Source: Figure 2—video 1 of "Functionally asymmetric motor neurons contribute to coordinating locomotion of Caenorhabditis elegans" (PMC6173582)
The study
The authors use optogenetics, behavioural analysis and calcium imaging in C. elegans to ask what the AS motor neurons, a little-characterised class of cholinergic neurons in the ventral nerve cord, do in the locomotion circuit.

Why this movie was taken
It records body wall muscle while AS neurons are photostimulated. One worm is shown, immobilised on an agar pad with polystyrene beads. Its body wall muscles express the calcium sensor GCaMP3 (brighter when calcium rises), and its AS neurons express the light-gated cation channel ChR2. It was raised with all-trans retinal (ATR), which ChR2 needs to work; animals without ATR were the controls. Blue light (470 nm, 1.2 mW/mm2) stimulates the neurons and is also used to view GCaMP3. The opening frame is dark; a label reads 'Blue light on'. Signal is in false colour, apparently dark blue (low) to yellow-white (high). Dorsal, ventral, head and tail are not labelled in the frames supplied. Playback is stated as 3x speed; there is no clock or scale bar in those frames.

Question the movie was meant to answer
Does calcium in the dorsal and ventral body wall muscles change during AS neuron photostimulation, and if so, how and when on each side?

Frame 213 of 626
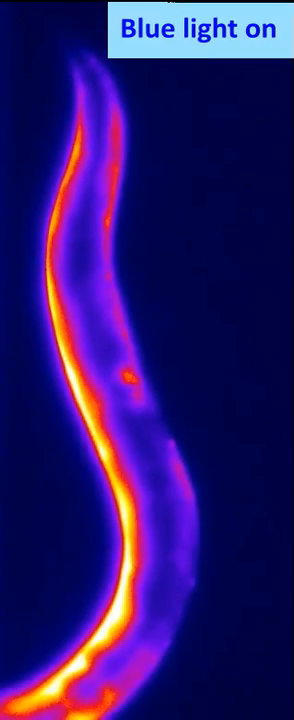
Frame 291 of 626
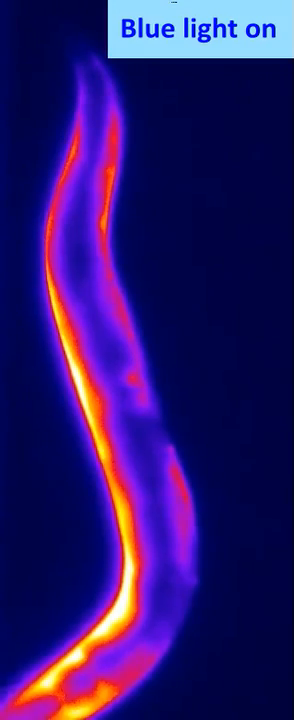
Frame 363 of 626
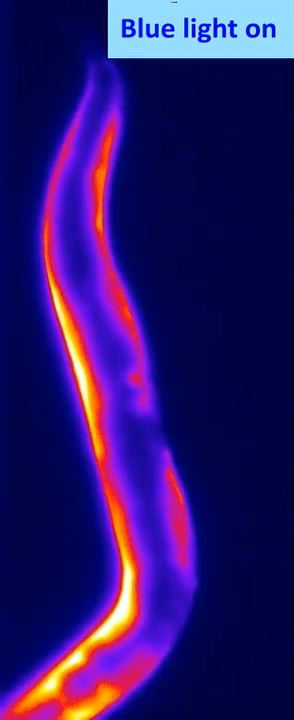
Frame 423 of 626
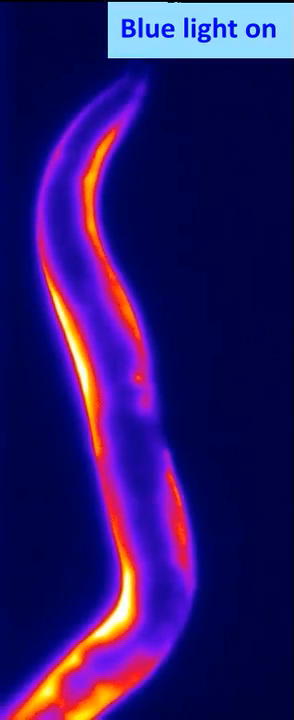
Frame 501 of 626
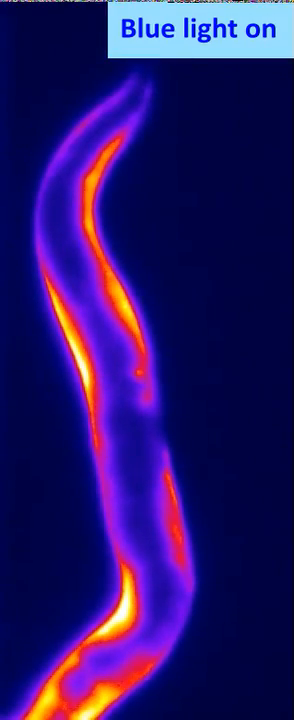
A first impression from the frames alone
A slow bending cycle survives under constant light and returns near the narrow end toward its starting order. Frames: near the tip, dorsal muscle leads at 49 to 213, ventral takes over by about 291 to 423 and the tip bends ventrally at about 349 to 403, then dorsal calcium returns from about 500 to 625. Meanwhile the older ventral and dorsal zones sit farther toward mid-body. The last frames again show dorsal activity near the tip followed by a ventral bend. Inference: approximately one cycle of an alternating rhythm, propagating away from this end and slowed by restraint, continues despite tonic AS depolarisation. One cycle in one worm does not establish rhythmicity.

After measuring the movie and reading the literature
Slow bending pattern continues under constant neuron stimulation
In one restrained worm whose AS motor neurons were held under constant stimulating light, muscle calcium in a short stretch near the narrow end went from the dorsal to the ventral side and back once, and the switches crept away from that end over roughly 20 seconds.

Three tests that this claim needs cannot be run here: a no-ATR worm measured along the body, a recording long enough for a second cycle, and silencing of other motor neurons. Rhythm and cause therefore remain untested. What follows comes from one worm.

Blue light drives AS neurons continuously, yet the muscle pattern does not settle. After the early dorsal response, 15 adjoining positions near the narrow end go dorsal, ventral and dorsal again; across the body, 23 of 129 positions do so, 58 switch once and 48 never switch. At 60-110 px the log2 dorsal/ventral ratio runs from +1.24 to -1.41 and barely back to +0.08. Bending follows the same course. Calcium leads the first swing by about one second but has no lead on the return, so stretch feedback may matter.

The switches travel. Dorsal-to-ventral moves from 120 to 270 px in about 264 frames, and the new ventral-to-dorsal switch from 15 to about 95 px, at 0.44-0.5 px per frame. A separate front runs from 400 to 565 px by half-times, though not by ratio crossings. It starts before the tip-side front reaches it, and beyond 565 px the order breaks down, so this is not one continuous wave. Bleaching, saturation and splices do not explain an exchange in both directions.

The narrow end is probably the tail, from the vulva's position and the wider far side, but the far side narrows somewhat too. If so, the switches travel as in backward crawling.

The best account is ordinary: the worm's own motor pattern, slowed by restraint, resurfaces once the onset response fades. The paper already reports alternating muscle activity in immobilised no-ATR worms and a response that decays in about three seconds. Its ATR+ kymograph, apparently from this worm, shows ventral calcium returning at one position. Free worms keep undulating during AS stimulation. The nearest outside papers show motor oscillations about tenfold slower in immobilised worms and ~50 s A-neuron cycles in glued, ablated worms.

Simple adaptation to light remains a serious rival, because most switching positions switch only once. Light avoidance is possible, since the strain is not lite-1.

What I did not find in the paper is the travel along the body and the tip's return to dorsal. A causal AS-to-AVA bias toward backward waves is conceivable but unlikely on this evidence. Body-axis kymographs of the existing ATR and no-ATR recordings, with head and tail marked, would decide most of this.

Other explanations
1. ChR2 adaptation, receptor desensitisation or circuit accommodation unmasks ventral muscle (25-30% as whole cause, likely contributor). For: mean ATR+ response is transient; 58 of 129 positions show only a single dorsal-to-ventral switch. Against: does not by itself predict a dorsal return at the tip at least 16 s after light-on, or ordered fronts.
2. Mechanical slip or stretch feedback leads and calcium follows (about 15% as initiator). For: abrupt move at 357-377; calcium has no lead on the return. Against: calcium leads the first swing by about 1 s.
3. Light avoidance: strain ZX2132 is listed as wt, not lite-1, so blue light itself could drive a motor program (15%, compatible with the best account). Against, for the onset only: no-ATR means stay near flat.
4. Imaging artefact (focus, bleaching, saturation, splice): under 5%; opposite changes on the two sides and a return, no splice.
5. On direction: narrow end is the head and the wave is forward-type, about 35%.

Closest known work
Nearest: PMC6173582 (source, opened): apparently the same worm; one-position kymograph, no-ATR alternation. Left as new: travel of switches along the body and the tip dorsal return under constant AS light, in one worm.
PMC7014571 Kaplan 2020 (opened): motor-neuron oscillations persist in immobilised worms, about tenfold slower. Same: slow intrinsic pattern under restraint. Differs: neurons, no AS drive.
PMC5780044 Gao 2018 (opened): A neurons oscillate in glued worms at ~50 s after premotor and B ablation; in crawling ablated worms VA11 precedes VA10 and waves start at the tail. Same: slow, possibly same direction. Differs: neuron calcium, ablated circuit; intact controls only sporadic.
PMC5780042 Fouad 2018 and PMC8966088 (search abstracts only, not opened): distributed rhythm generators; rhythmic muscle currents from the backward circuit.

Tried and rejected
First midline tracing failed; redone. Lag correlation between positions: all lags ran away from the tip, but drift-like traces correlate 0.88-0.99 anyway, so not relied on. Calcium-to-bend lag correlation: usable only at 50-170 px (6-46 frames, calcium first); most other lags hit the search limit and are discarded. 'Calcium precedes bending throughout' rejected: no lead on the return. 'Mid-body shows no ordered travel' rejected as too strong: half-times are ordered at 400-565 px, though ratio crossings are not. One continuous wave along the body rejected. 'Far body does not taper' rejected. No pre-light baseline exists, because the same light images and stimulates. Literature searches found no paper on this exact case.

